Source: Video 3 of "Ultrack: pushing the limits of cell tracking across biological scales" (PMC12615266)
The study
The authors present software that takes several candidate cell outlines (segmentations) for each time point and chooses among them while linking cells over time. They test it on many kinds of recordings, from cultured cells to whole embryos.

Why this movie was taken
It is the multicolour test case. The cells are MDA-MB-231 human metastatic breast adenocarcinoma cells in culture on collagen-coated glass, given mixtures of red (mCherry), green (eGFP) and blue (EBFP2) fluorescent proteins by lentivirus (LeGO vectors). The colours mark cells only; they do not report an activity. Cells were imaged at 10x every 10 min for 2 days. In the paper, outlines come from Cellpose and from Otsu thresholding plus watershed, run on each colour channel. The file is an edited presentation: it opens with a title card, and a late section is labelled "Full Lineage Tracing", with coloured lines attached to cells. Unsure: panel layout, the exact meaning of line colours, and the time span shown. No scale bar or clock is visible in the two frames checked.

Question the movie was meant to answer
What cell outlines, tracks and lineages does the program produce from a three-colour recording when given outlines from different algorithms?

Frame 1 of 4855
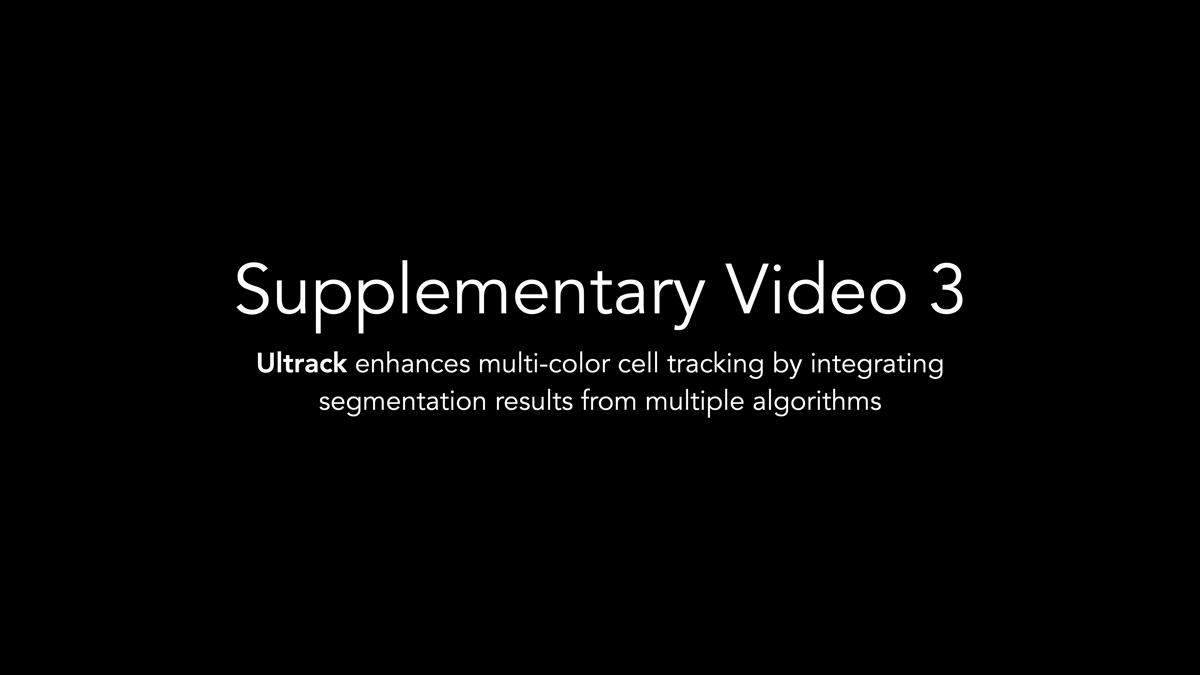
The system is a culture of MDA-MB-231 cells, a human metastatic breast adenocarcinoma line, crawling and dividing on collagen-coated glass. In other work these cells are mesenchymal-like: they make few stable E-cadherin junctions, so they tend to move individually, pushing actin-rich protrusions forward, gripping collagen through integrins and pulling the rear along with actomyosin. They typically round up for mitosis, then respread as two daughters, with a cycle of roughly a day or more, so a two-day recording could span one or two divisions per lineage.

Lentiviral LeGO vectors insert mCherry, eGFP and EBFP2 genes into each cell's genome in varying combinations and copy numbers. Because integrated copies pass to both daughters, relatives should share a similar hue, a heritable mark of identity rather than a readout of activity. Expression level can still drift, and unrelated cells can match by chance.

The experiment asks whether outlines from different algorithms can be combined to follow these shape-changing, touching cells and their descendants at 10-minute intervals. For now the frame holds only a title card announcing multicolour tracking; no cells are visible, so their density, shape, motility and division state cannot yet be judged.

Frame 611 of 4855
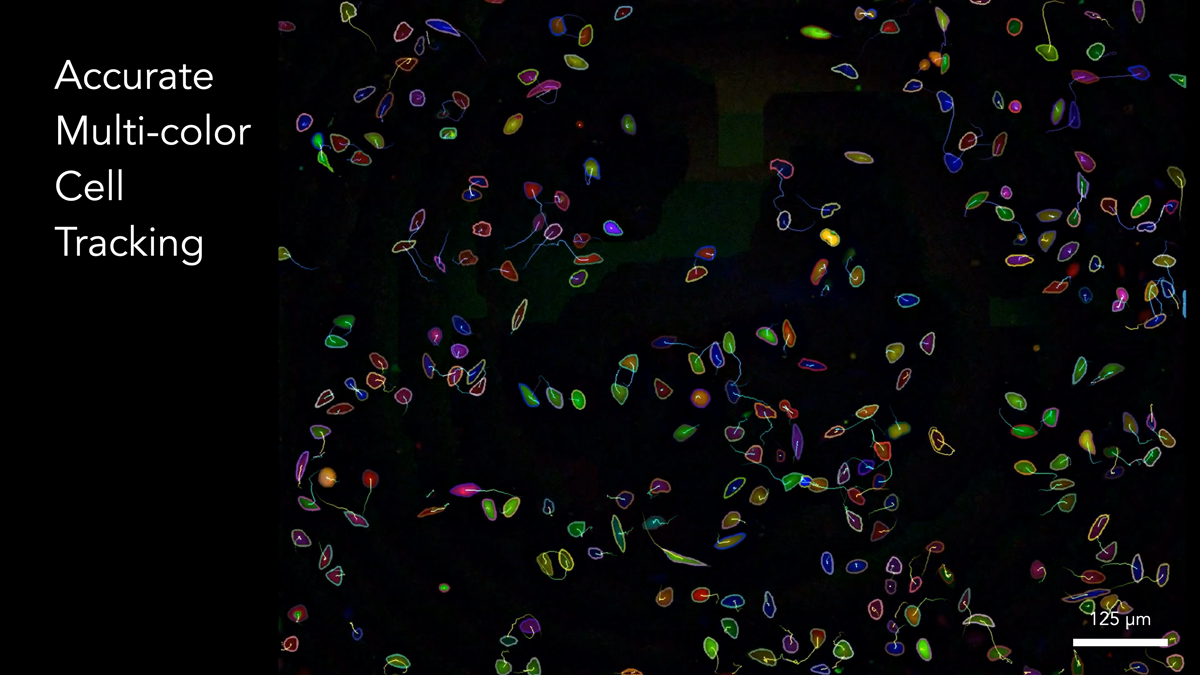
The culture is both migrating and proliferating, and the cells become visibly more crowded, probably mostly through division with some entry at the field edges. One eGFP-rich cell near the left edge brightens into a compact doublet and then spreads as two daughters that still share its hue, as expected if both inherit the same integrated vectors. The brightening probably reflects rounding, which stacks more cytoplasmic protein in the light path, rather than new expression. A bright two-lobed cell in the upper middle may now be in cytokinesis.

Motility varies widely between neighbours. One elongated cell carrying mCherry and EBFP2 travels roughly 120 µm with its track trailing behind, suggesting stable front–rear polarity, while others loop or barely move. Cells mostly travel singly, consistent with weak cell–cell adhesion. A round, bright cell near the centre stays rounded and nearly fixed throughout, so brief mitotic rounding is unlikely; poor attachment, arrest or death could explain it.

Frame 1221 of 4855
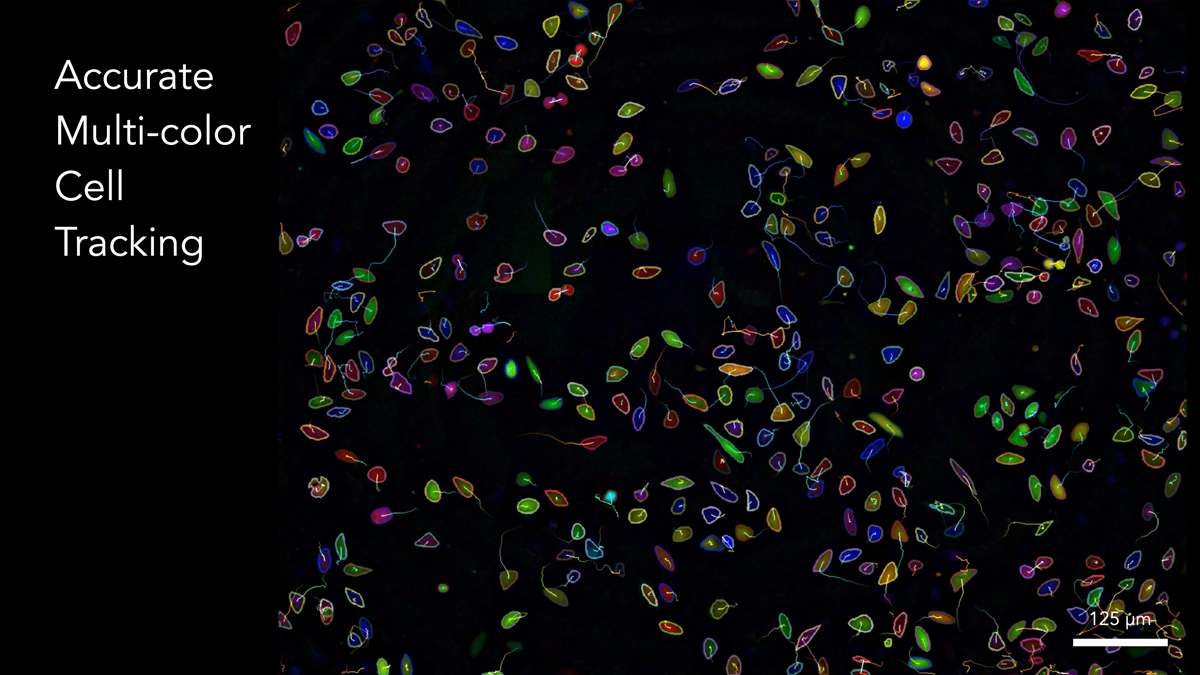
Proliferation now outpaces dispersal in places, so single lineages become local patches of matching hue. Right of centre, a few eGFP-rich cells become a cluster of about ten; late in the interval two neighbours there become bright spheres together, split into compact doublets at almost the same time, and a third rounds soon after. Relatives probably divide close together because they inherit similar cell-cycle states, then stay near one another when they migrate little. Shared hue supports kinship but does not prove it.

The compact mCherry/eGFP cell near the centre, still for so long, brightens sharply, stays a bright sphere for roughly 2 h at the stated 10-minute imaging interval, and splits into two daughters that spread. Its earlier compactness was therefore probably poor spreading in interphase, not a long mitosis, arrest or death. The two-lobed cell above it also gives way to separate, spread cells. New paired cells now include a right-hand one whose lobes appear joined by a thin bridge, probably late cytokinesis. By contrast, a bright compact cell near the top stays in place, at times breaking up into small lobes before looking round again, so it may be arrested or dying.

Elsewhere, long curved tracks show that crowding has not stopped individual migration.

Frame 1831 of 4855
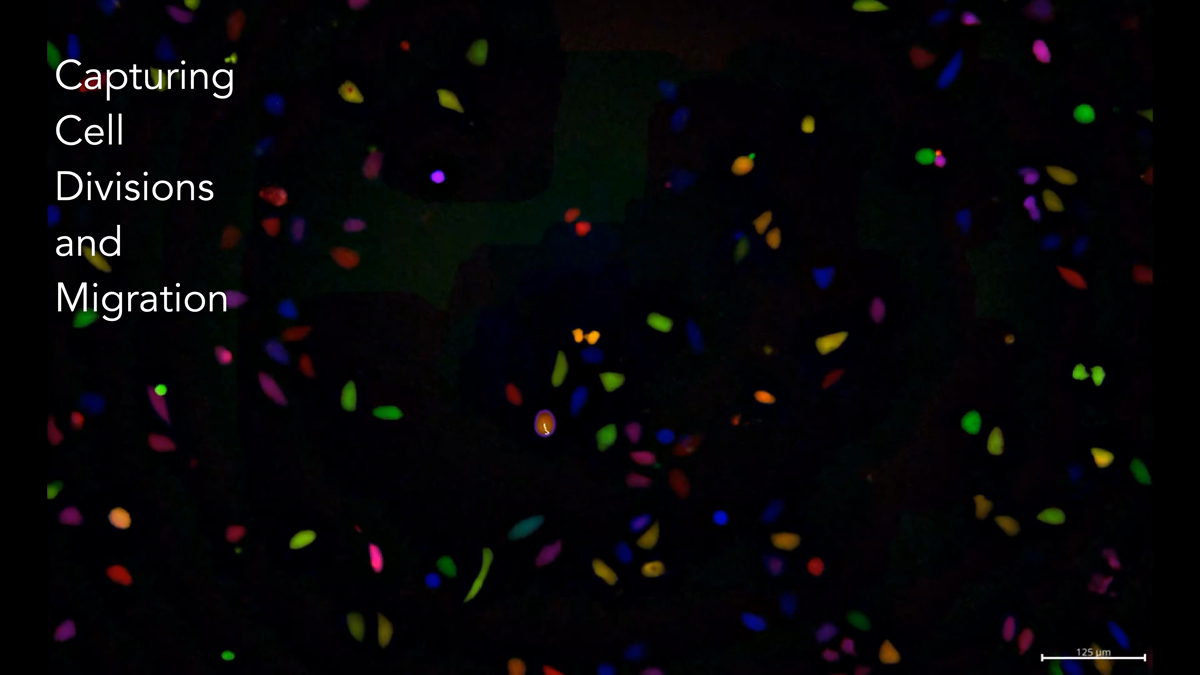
The culture keeps filling with cells until the presentation returns to the start of the same recording. The same cells reappear in the same arrangement, slightly magnified, so the drop in density is a replay and not cell loss.

Before the cut, the compact eGFP-rich group right of centre loosens, and similarly coloured cells end up spread among neighbours of other hues, often with long tracks. The local patch was therefore temporary: migration can mix probable relatives back into the population, consistent with weak cell–cell adhesion. Bright, round cells and doublets still appear despite crowding, so division probably continues without strong contact inhibition.

In the replayed sparse field, an mCherry/eGFP pair near the centre has bright, tapered lobes facing each other, and an eGFP-rich pair lies to the right. Both look like daughters in late cytokinesis or just after it, before full respreading. Below the central pair, the oval mCherry/eGFP cell singled out for tracking is the same compact central cell that later rounded and divided in the first showing. Its very short track fits a poorly spread cell that is hardly migrating yet.

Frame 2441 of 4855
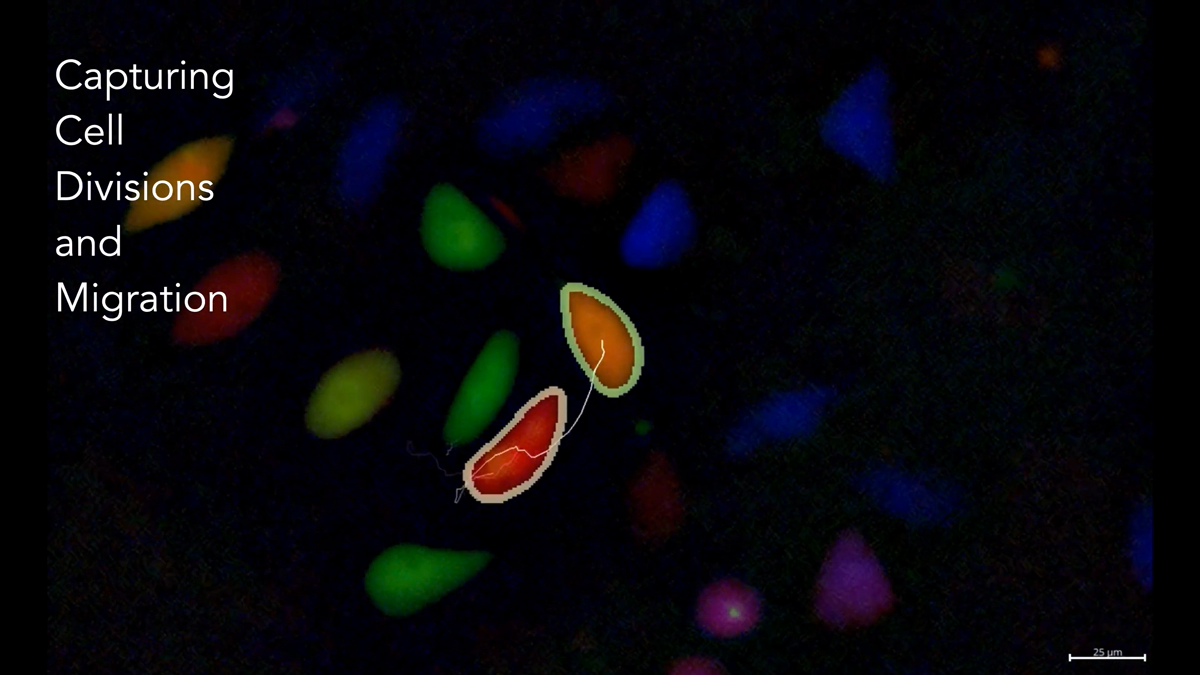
The singled-out mCherry/eGFP cell completes the division already seen in the first showing, and its two daughters begin to separate. It first stays fairly compact and moves only a short way, with steady signal, then becomes a sphere whose mCherry signal rises to about 1.7 times its earlier level. It stays so for about a dozen recorded images, roughly 2 h, as expected in mitosis: cortical actomyosin and osmotic pressure probably round it up while adhesions are remodelled, making room for the spindle. Two daughters follow, side by side, with similar hue. They are soon flatter and dimmer again, so the brightening was probably a change in thickness, not expression. Cells look larger only because the view zooms in.

One daughter elongates and moves away, suggesting that polarity and migration resume after respreading. Its sister, about 45 µm away, slides alongside an eGFP-rich neighbour and becomes almost purely mCherry. Its body moves and changes shape continuously, its mCherry level stays steady, and eGFP fades within it in irregular patches, so it is very probably the same cell. eGFP is normally long-lived, and an overlapping mCherry cell would add red without removing green. The loss is more likely in how the image was corrected beside a bright eGFP cell than in the protein, so kinship still stands.

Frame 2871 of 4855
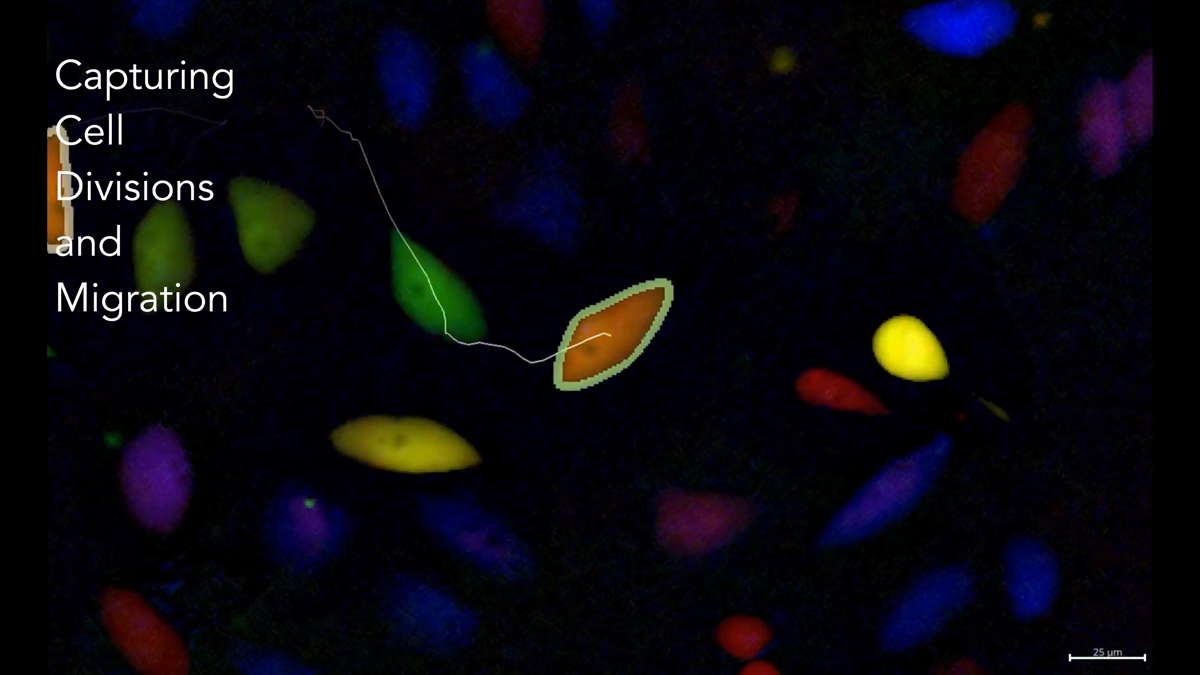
The two daughters of the tracked cell meet, separate and then disperse, and neither visibly divides again. The lower sister, earlier almost purely mCherry, regains its eGFP gradually while its body and track stay continuous. It was therefore the same cell throughout, and the brief hue change was not a switch to another lineage.

The sisters touch at tapered tips, then part, so shared ancestry does not hold them together. Weak cadherin adhesion probably helps; contact-triggered repolarisation is possible but not shown. One sister then lingers, leaving a tangled stretch of track, before making a long, nearly straight run and turning. At the start of that run it becomes very long and thin toward its new front, and its body then fills the extension and shortens, as expected when a gripped protrusion is followed by rear contraction. The pair ends roughly 180 µm apart. This pattern suggests intermittent polarity: a stable front forms, persists, then reorients.

Neighbours of several hues round and split during the same interval. To the right, a spindle-shaped mCherry/eGFP cell shortens into a bright, compact oval, leaving a thin remnant nearby, probably a retraction fibre. It may be entering mitosis, though simple rear retraction or detachment could look similar.

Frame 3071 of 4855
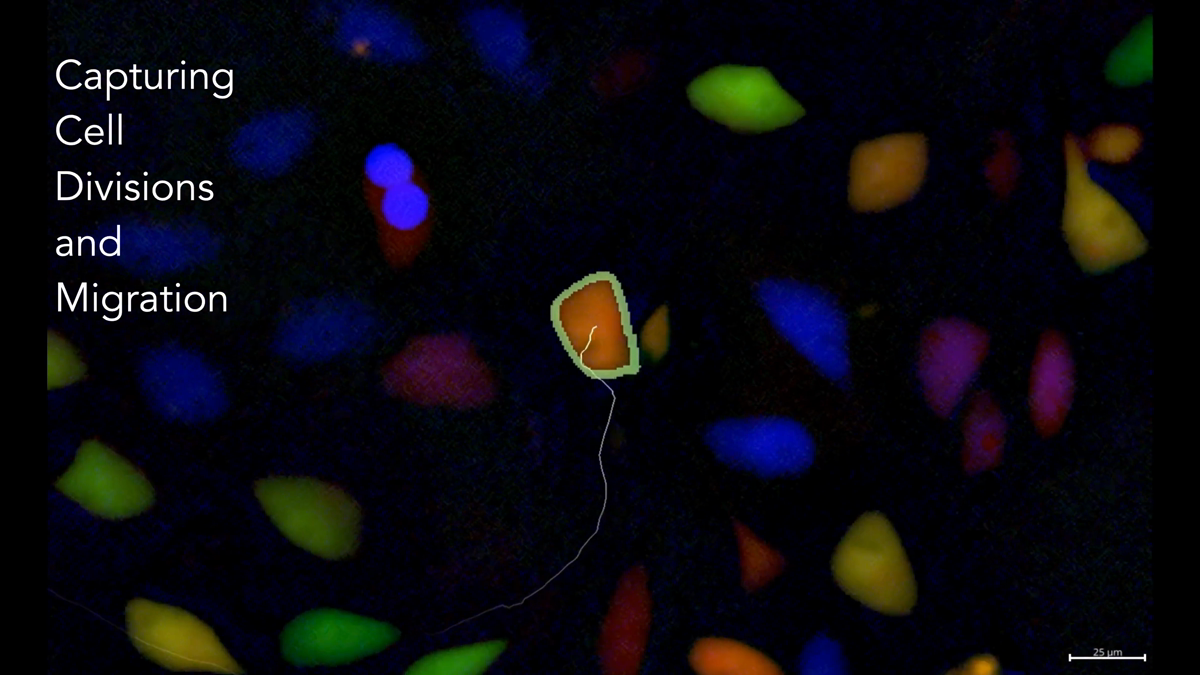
The dividing neighbours now show the sequence from mitosis to respreading. An eGFP-rich cell beside the tracked cell's path shortens from a spindle into a bright sphere, becomes two compact daughters, then flattens, dims and elongates. An EBFP2-rich pair stays joined by a thin bridge while its lobes already spread, then separates. This fits cytokinesis, in which the actomyosin ring has closed and traction on the collagen may help stretch the bridge before abscission. A second EBFP2-rich cell rounds up and ends as a doublet over an mCherry cell. The compact mCherry/eGFP oval on the right gives way to two similarly coloured cells, favouring mitosis over detachment.

The tracked daughter remains undivided. It runs about 80–90 µm, then slows and broadens from a spindle to a polygon, probably as its front–rear polarity weakens. Its sister reappears briefly: it extends a thin front in which only mCherry shows, then looks almost purely mCherry as it passes a bright, just-divided mCherry/eGFP pair. Another mixed cell, touching a bright eGFP daughter, loses its eGFP except for an island and then regains it in place. The hue change is therefore probably an imaging effect next to very bright cells, not a mistaken sister.

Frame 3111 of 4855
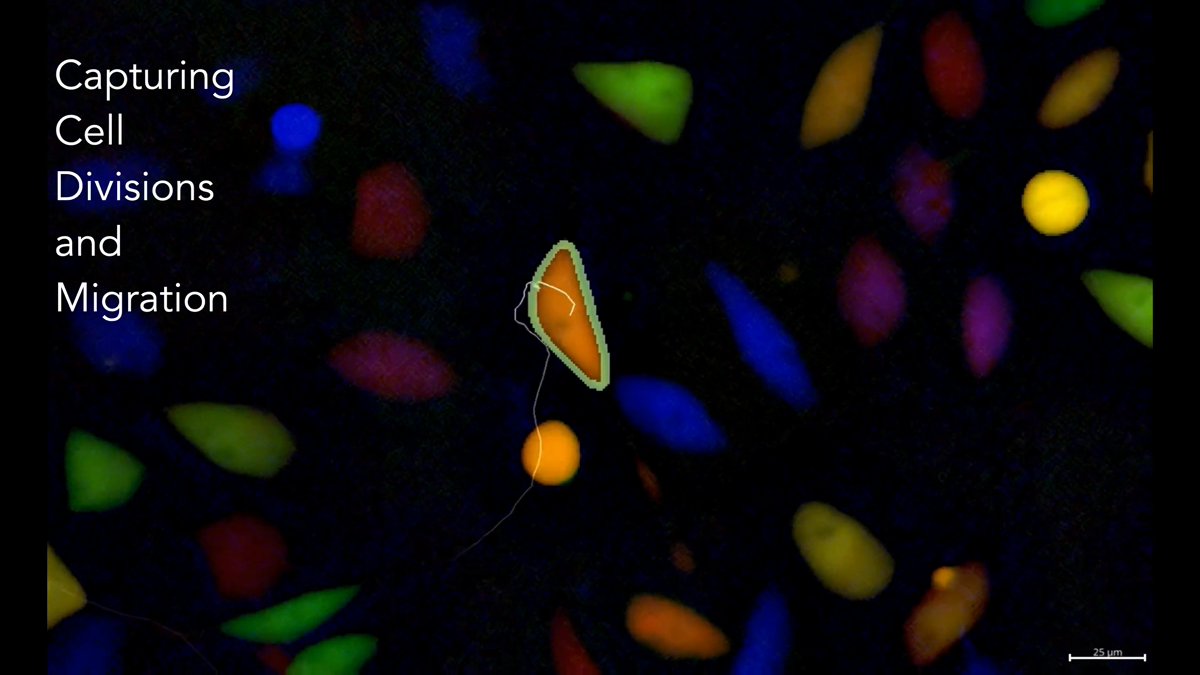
The tracked mCherry/eGFP daughter regains an elongated axis after its broad, polygonal pause, yet makes only a short hook in its track. This supports intermittent polarity: its front probably weakens and re-forms in a new direction before any new long run. It still does not divide.

Two neighbours pass from spread to spherical. At the right, an mCherry/eGFP cell pulls in its long neck, parts from the smaller cell it touched, then brightens into a sphere that persists, probably in mitosis. A similar cell below the tracked daughter goes from triangle to sphere, while dim, thin fragments remain nearby, possibly retraction fibres or its severed tail. Neither has visibly divided, so mitosis is likely but unproven.

The EBFP2-rich daughters respread unequally: one dims and flattens while its sister stays round and bright, suggesting that adhesion recovers at different rates even between sisters. The mCherry cell they overlapped emerges alongside, confirming it is separate.

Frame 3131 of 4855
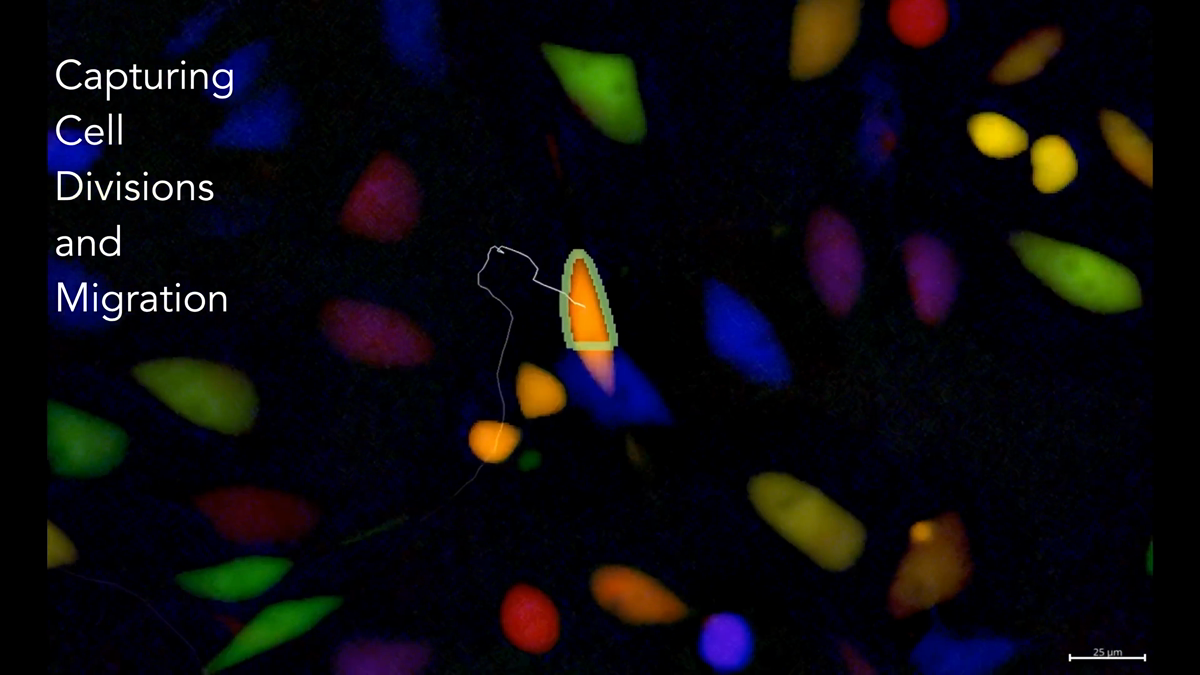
Both spherical neighbours now divide, confirming that their rounding was mitotic. The mCherry/eGFP cell at the right splits first: its lobes are joined by a tapered bridge, as expected when the actomyosin ring closes, then become two compact daughters. The bridge is no longer visible, though it may be too thin to resolve before abscission. The sphere below the tracked daughter divides slightly later, and one of its daughters already has pointed corners, suggesting renewed adhesion. The EBFP2-rich sister that had stayed round now flattens and dims, so its delay was temporary.

The tracked daughter shifts about 15–20 µm toward an EBFP2 neighbour, then narrows and brightens. It is probably retracting and thickening, perhaps before mitosis, but it is not round. Its tip overlaps that neighbour, where the outline cuts it short.

Two mCherry-rich cells and an EBFP2-rich cell also become rounder and brighter, probably entering mitosis.

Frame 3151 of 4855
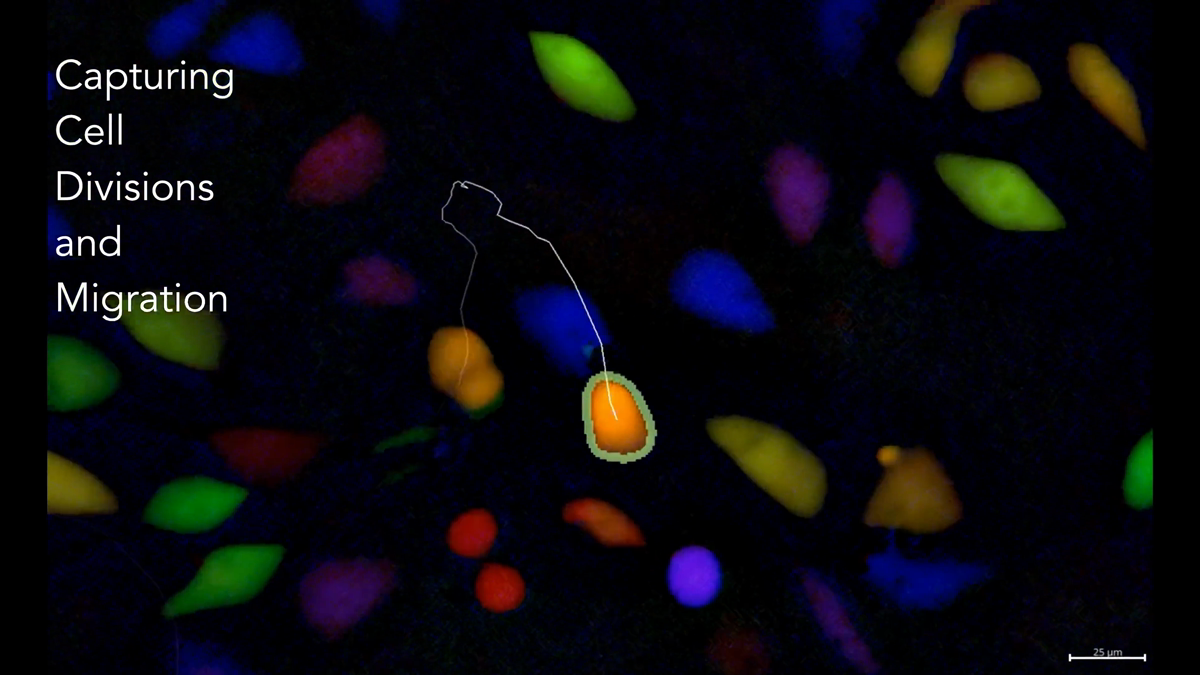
The tracked daughter resumes persistent migration, probably with its new front stabilised. It crosses the EBFP2 neighbour, their signals mixing where they overlap, and emerges on the far side after a nearly straight run of about 60 µm. The neighbour stays nearly in place, so contact neither stops the runner nor makes it turn back, which suggests weak contact inhibition of locomotion here. The narrowing I read as possible mitotic entry was therefore at least partly the polarised shape of a migrating cell. It now shortens into a bright oval, as if its rear has caught up or it is beginning to round, but it has not divided.

An mCherry-rich sphere divides into two small round daughters, confirming mitosis, while the EBFP2/mCherry sphere stays round. The two mCherry/eGFP sister pairs that had just divided dim and flatten as they respread: the right-hand pair touches, then parts, whereas the other comes together and overlaps, showing that sisters need not separate steadily after division.

